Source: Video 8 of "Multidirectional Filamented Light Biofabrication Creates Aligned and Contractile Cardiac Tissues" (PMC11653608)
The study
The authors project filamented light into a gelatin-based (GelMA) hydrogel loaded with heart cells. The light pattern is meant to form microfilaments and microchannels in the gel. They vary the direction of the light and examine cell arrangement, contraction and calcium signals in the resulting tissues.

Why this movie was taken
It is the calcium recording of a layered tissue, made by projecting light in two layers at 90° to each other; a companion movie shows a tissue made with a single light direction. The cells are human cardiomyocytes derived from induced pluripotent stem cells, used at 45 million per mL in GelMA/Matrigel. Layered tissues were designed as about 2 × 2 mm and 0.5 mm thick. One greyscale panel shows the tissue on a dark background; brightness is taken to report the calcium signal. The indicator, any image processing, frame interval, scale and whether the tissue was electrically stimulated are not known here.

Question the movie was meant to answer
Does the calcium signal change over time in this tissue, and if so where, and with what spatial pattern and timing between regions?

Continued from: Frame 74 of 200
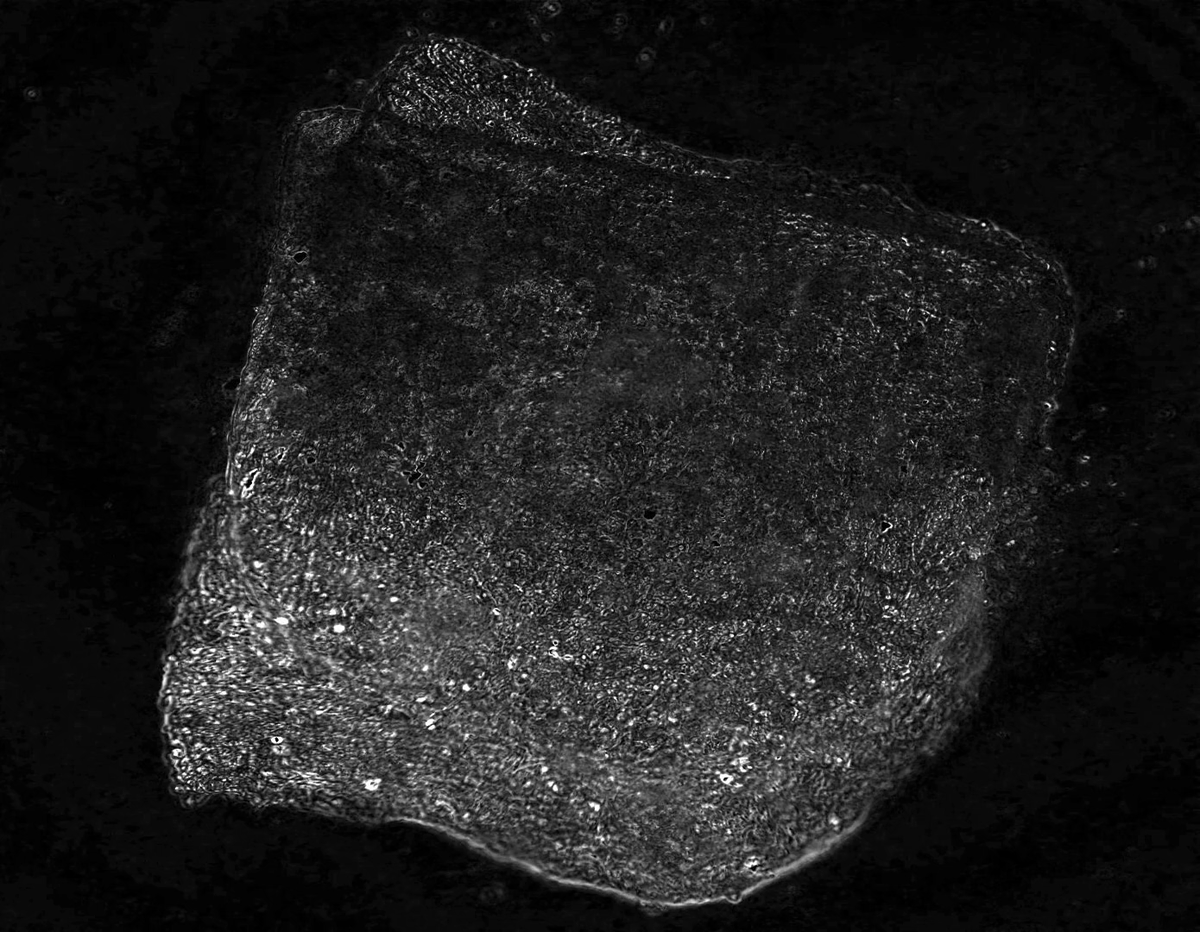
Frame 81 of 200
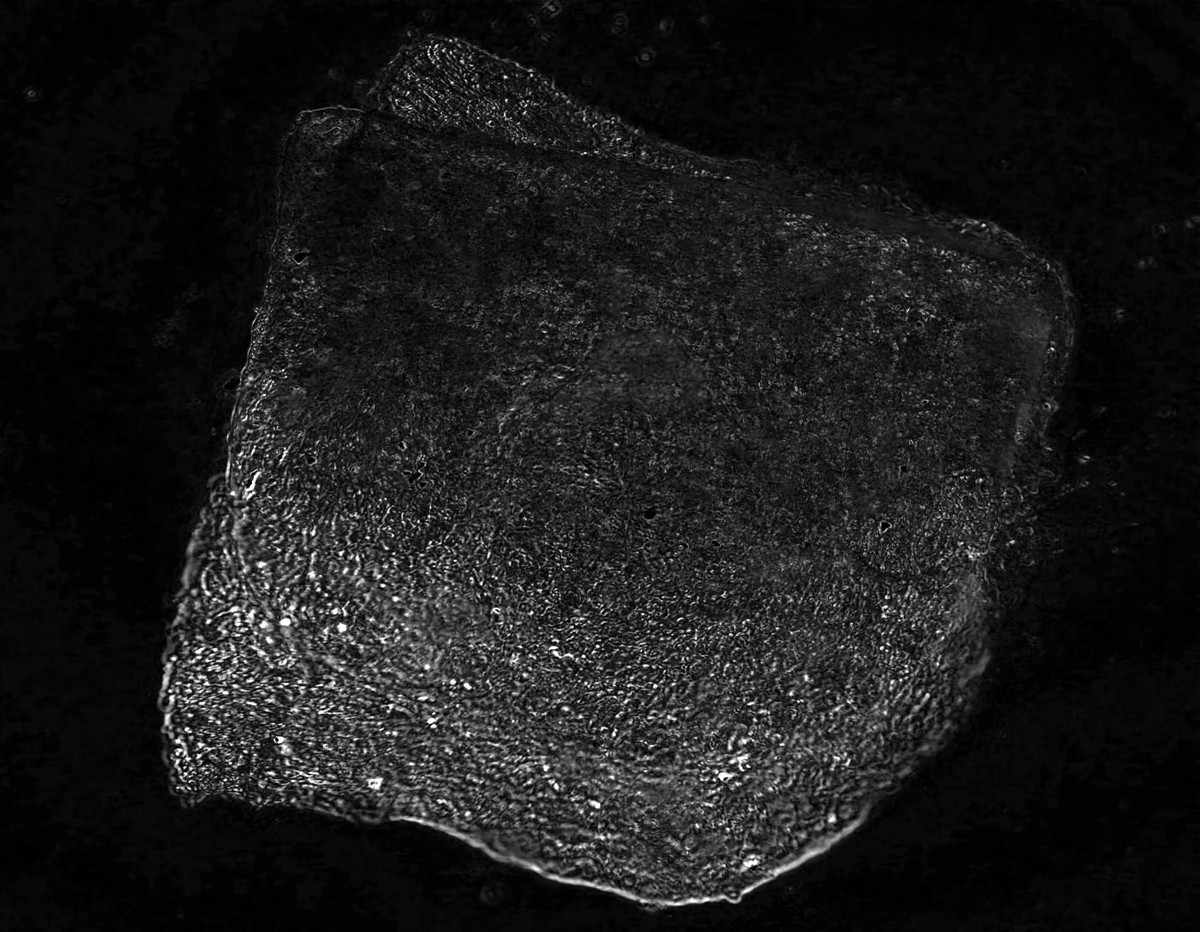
The tissue completes another beat and is already firing again, with calcium refilling the lower dark patches one frame after a quiet diastole. In the beat just finished, the cells shortened within a frame, held for about one more, then lengthened as the diffuse signal faded, and they rested with dark patches and outward landmarks before this new rise.

This frame catches the cycle later than frame 74: the landmarks on both lower flanks are almost fully inward and the lower glow is a little weaker. That drift suggests a period slightly under seven frames, and the shortening shows no obvious rundown.

The strip inside the upper-right margin is now clearly brighter than at frame 74, while the adjacent outer edge still lies near its relaxed position. Bunching of that edge is therefore an incomplete explanation, and delayed activation, perhaps through gap-junction conduction, is plausible. Yet the strip brightens as the lower tissue pulls in, so tilt or refocusing is not excluded. The upper half just inside the strip has already brightened weakly, so any delay is concentrated at the margin and no continuous front is resolved.

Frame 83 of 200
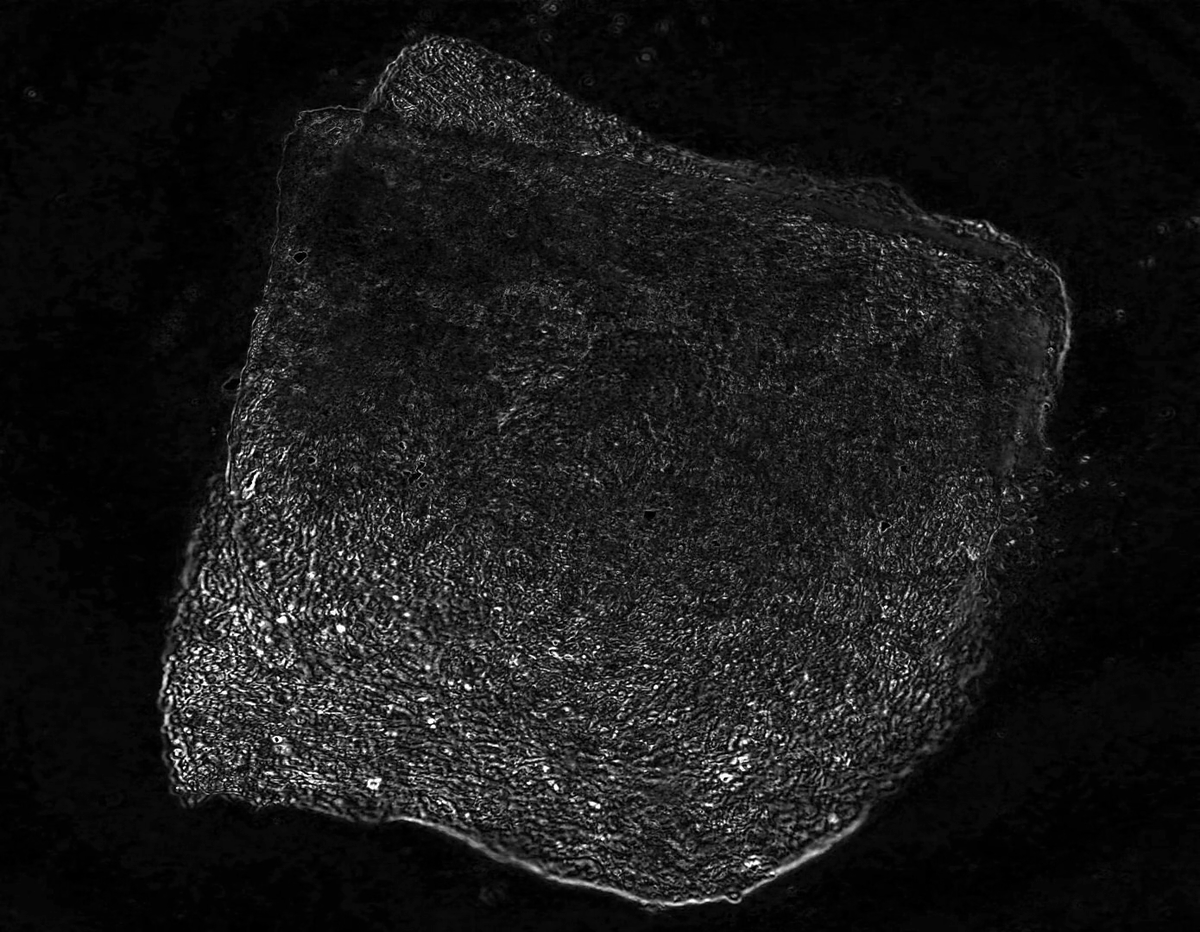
The tissue moves from calcium rise to calcium decline while still contracted. In the lower tissue, the diffuse glow weakens over two frames but is not gone: its smooth patches remain about twice as bright as at rest. The first step of that fall may be mostly display scaling, since the background outside the slab dims in the same step; the second occurs as the background recovers and is the better evidence of clearance. Landmark cells draw in very slightly, then begin to ease outward, so force appears to outlast the calcium peak. That is the expected order if SERCA and the sodium-calcium exchanger lower cytosolic calcium before crossbridges finish detaching.

The right margin runs later. Its upper strip is strongest one frame after the previous one, and clear signal remains now. The adjacent outer edge pulls inward over that same step and stays there. Later calcium followed by later shortening would fit delayed activation, possibly by conduction through gap junctions. Yet because the strip's strongest signal coincides with inward movement, bunching or refocusing could still contribute. The upper half remains above its resting brightness, so it shares the beat weakly.

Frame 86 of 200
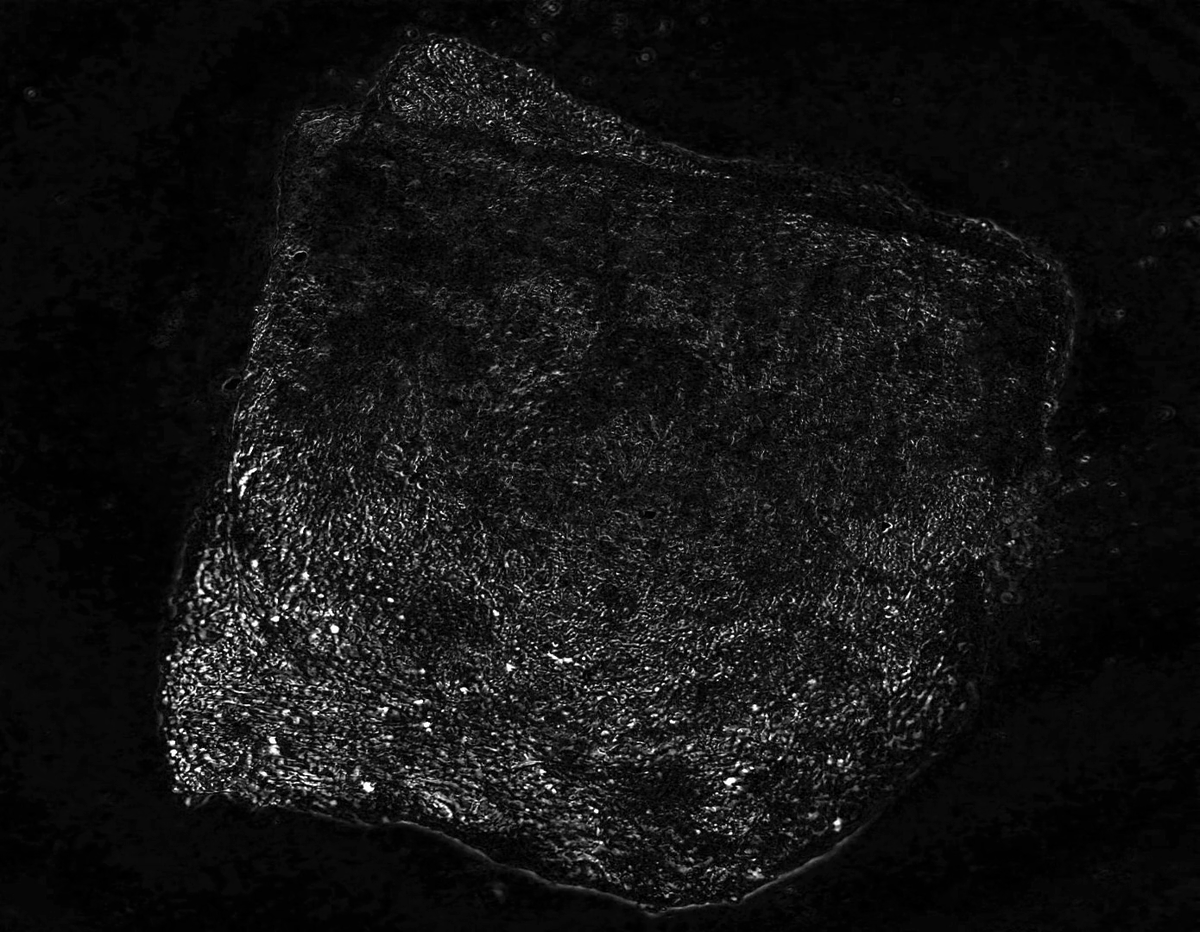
The tissue relaxes from its beat and settles into diastole. The cells in the lower tissue lengthen mainly over the first two frames, with landmarks on the left moving outward and those on the right moving slightly right and down; over the last step they barely shift. The remaining diffuse glow fades over the same interval and the dark patches deepen, consistent with SERCA and the sodium-calcium exchanger finishing calcium removal while crossbridges detach and the stretched gel recoils.

At the right margin, the diffuse strip loses more than half of its excess brightness in the first frame and nearly all of it by the second. The bright outer contour weakens over the same frames as the edge moves outward. Calcium clearance and lengthening overlap here, so their order cannot separate true calcium decay from release of a bunched edge.

Bright points in the lower left become more prominent as the diffuse glow falls, so they probably reflect focus or processing more than the transient. No new firing appears; at the established rhythm, it is due in one or two frames.

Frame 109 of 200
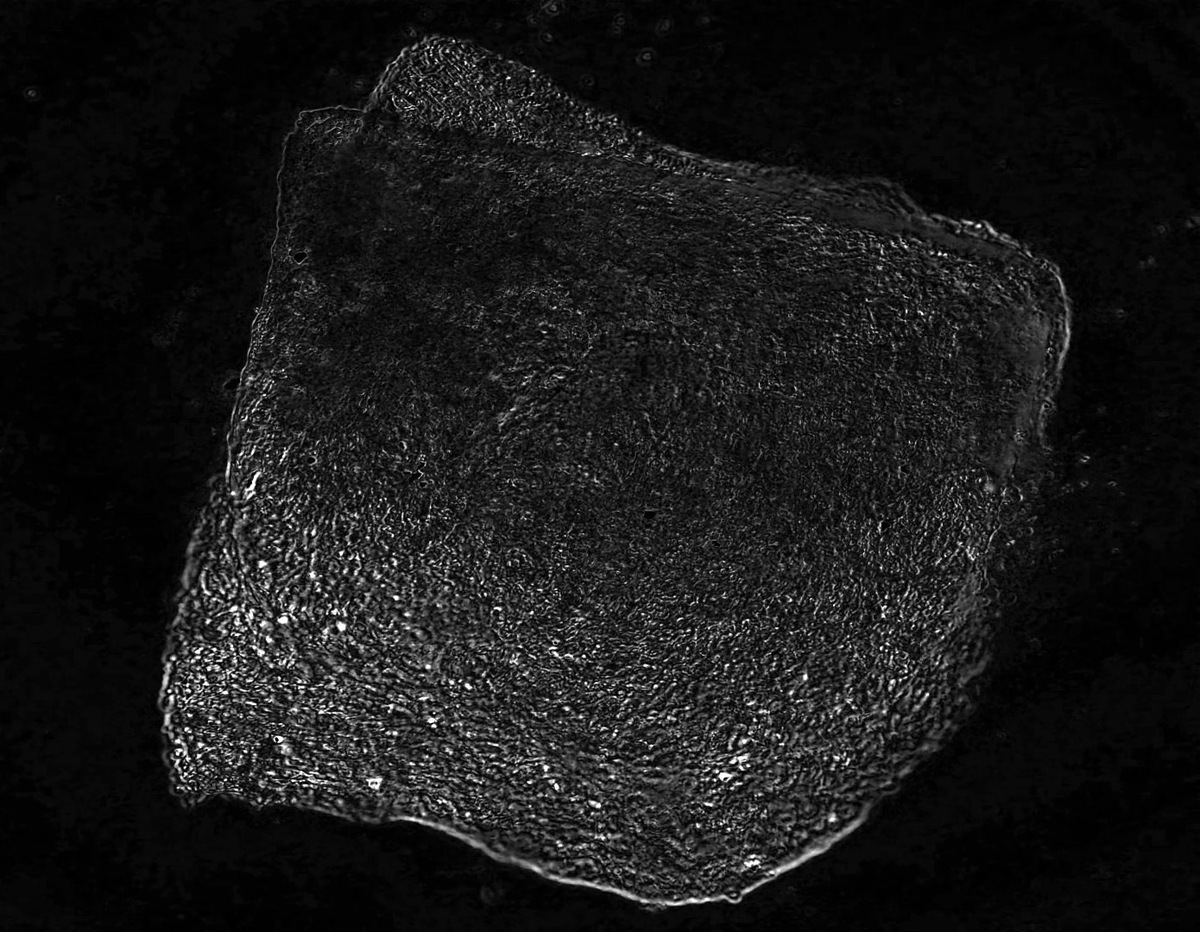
The tissue is still beating in the same pattern, and this frame catches it contracted, with calcium already falling. In the latest beat, diffuse signal rose within one frame (107), strongest at the lower left and reaching the lower-right flank and centre, while landmark cells had moved only about a quarter of their way inward. One frame later the cells had shortened, and the glow had weakened but still stood well above rest. Counting from frame 8, the rises fit a period of about 6.6 frames, and the shortening shows no obvious rundown, as expected if sarcoplasmic reticulum stores refill between beats.

Frame 87 caught an earlier moment of a beat: the lower tissue had reached about 40 percent of its rise, the centre and right flank under 30, the upper half under 20, and the upper-right strip under 10. The strip was again nearly dark at the frame 107 rise and strongest one frame later. A repeated order suggests a stable activation route, possibly through gap junctions, although shortening coincides with the strip's rise and could contribute.

The lower patches lose their glow gradually and darken fully only as cells lengthen. The upper half brightens weakly in each beat.

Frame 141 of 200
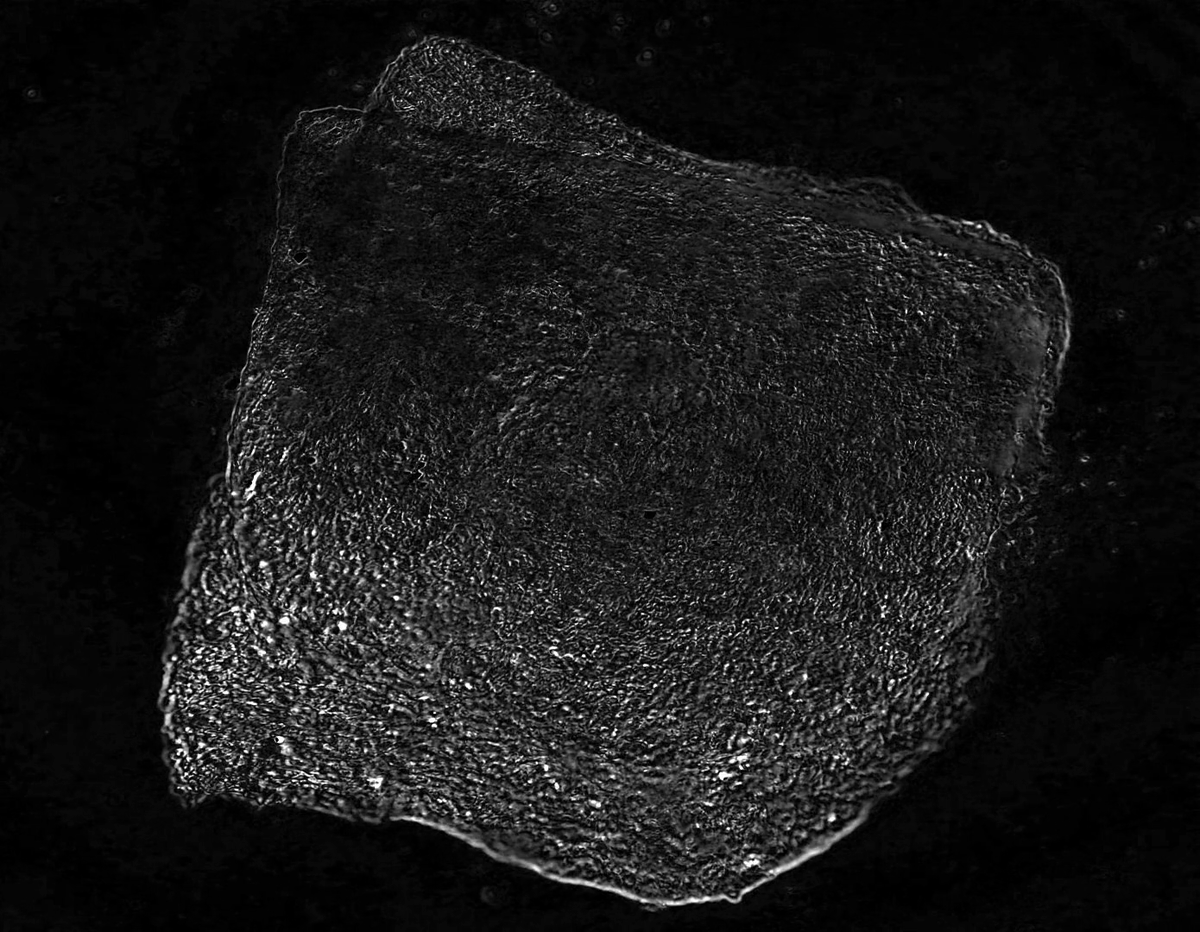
The tissue keeps its beat and regional pattern after about five more cycles. Here it is again shortened with calcium falling, and its outline, landmark cells and regional brightness closely match frame 109. The newest rise, at frame 140, still fits a period of about 6.6 frames, and the cells shorten as far as before, suggesting that sarcoplasmic reticulum release and refilling remain balanced.

In this beat, diffuse calcium signal fills the lower patches and reaches the centre and, weakly, the upper half just as landmark cells jump inward, whereas in the frame 107 beat they had moved only a little. The beats are being sampled at different phases, so the calcium-to-shortening delay is under one frame. Shortening takes about one frame, while lengthening takes mostly two after a hold, and the patches are darkest at its end.

The upper-right strip is already bright at frame 140, about three quarters of the way to its present maximum, because this beat was sampled late. It still peaks after the lower tissue. That fits delayed activation, but the strip brightens as the cells shorten and its margin also sharpens now, so refocusing could add to it.

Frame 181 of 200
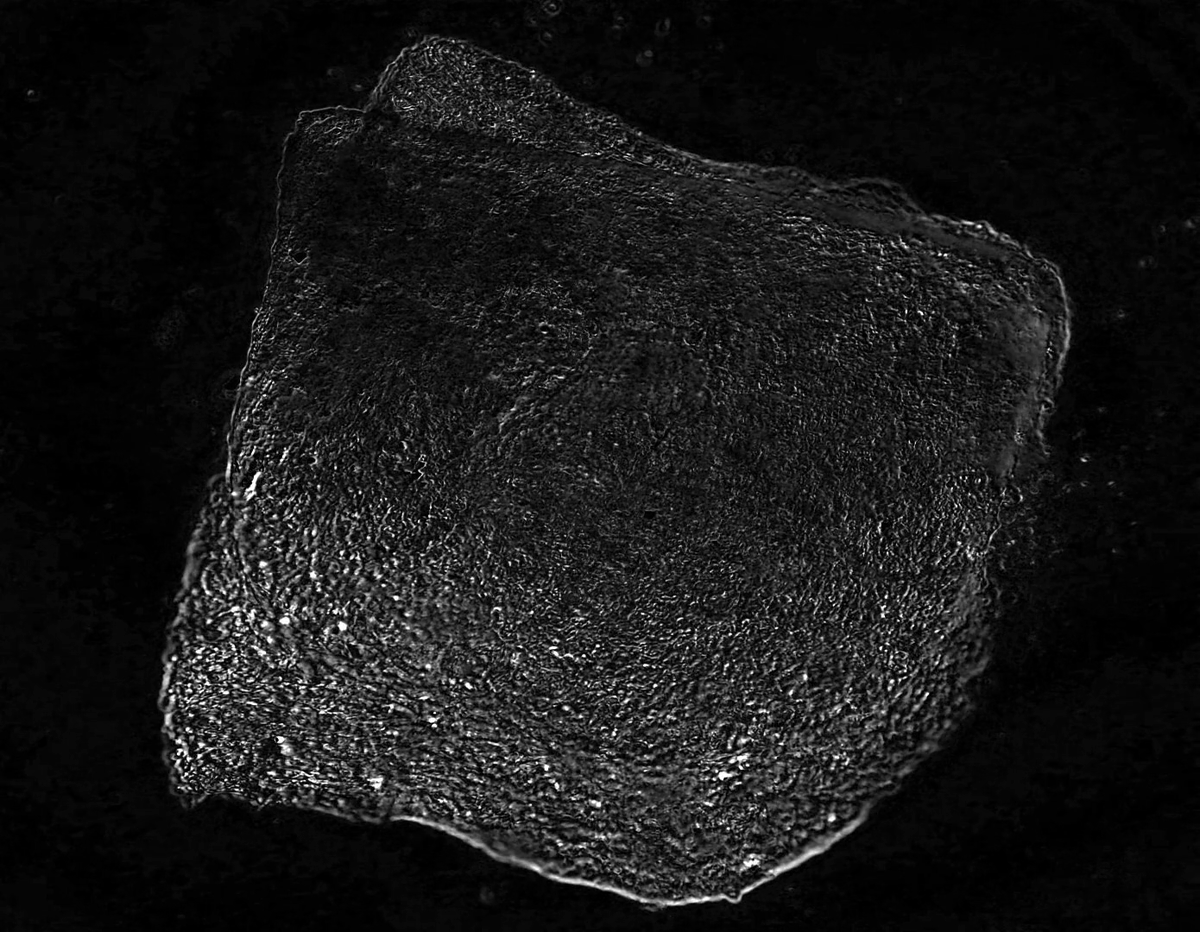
The tissue keeps its rhythm through six more beats. It is caught here shortened with calcium falling, and its outline, landmark cells and regional brightness closely match frame 141, so there is no sign of lasting compaction or lost response. Calcium rises at frames 140 and 180 keep the period near 6.6 frames, probably paced by automaticity or external stimulation. The cells still shorten by the same amount, but processing could hide slow dye loss or a change in transient height.

In the latest beat, diffuse calcium signal fills the lower patches, centre and right flank within one frame, with most shortening in that same step. The upper half also brightens, weakly. The upper-right strip is then only part-way up and strongest one frame later. Frames 146, 166 and 186 belong to neighbouring phases of this rhythm; the first two, already past, caught the lower tissue rising before the upper half and margin. This stable order favours coupled cells following a repeated activation route, though contraction-linked refocusing still cannot be excluded at the margin.

Lengthening is mostly a two-frame step after a brief hold. The lower patches darken fully as lengthening ends, consistent with calcium clearance and crossbridge detachment overlapping.

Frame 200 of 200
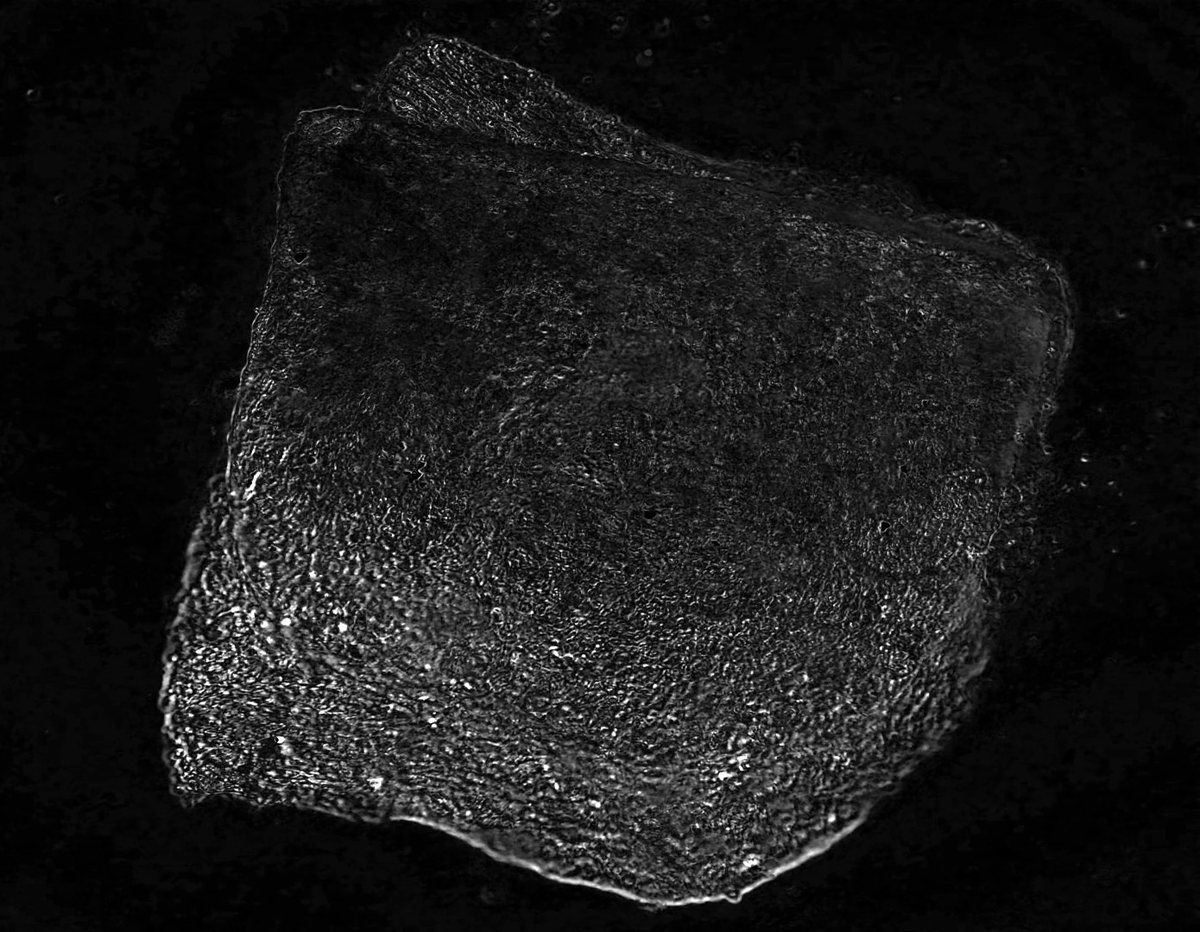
The tissue ends the recording mid-beat, with the lower calcium signal risen and the cells already shortened. It fired at frame 193 and again at 200. The earlier rise preceded most of the shortening, while this one already shows landmark cells fully drawn in and a weaker lower glow. That difference is expected when a period near 6.6 frames is sampled seven frames later. The period and the amount of shortening have held from frame 8 without visible rundown.

In the frame 193 beat, diffuse signal also reached the centre and, at about half of its full response, the upper half while the slab was still largely extended. Signal there before shortening shows that the weak upper response is not only motion.

The upper-right strip was near rest at 193, strong one frame later, and is already bright now because this beat is caught late. Together, this favours repeatable, coordinated calcium release with the lower tissue leading, probably through gap-junction coupling, though the strip's lateness may partly reflect contraction. No moving front was resolved in single frames, and the crossed architecture's contribution cannot be judged from this tissue alone.

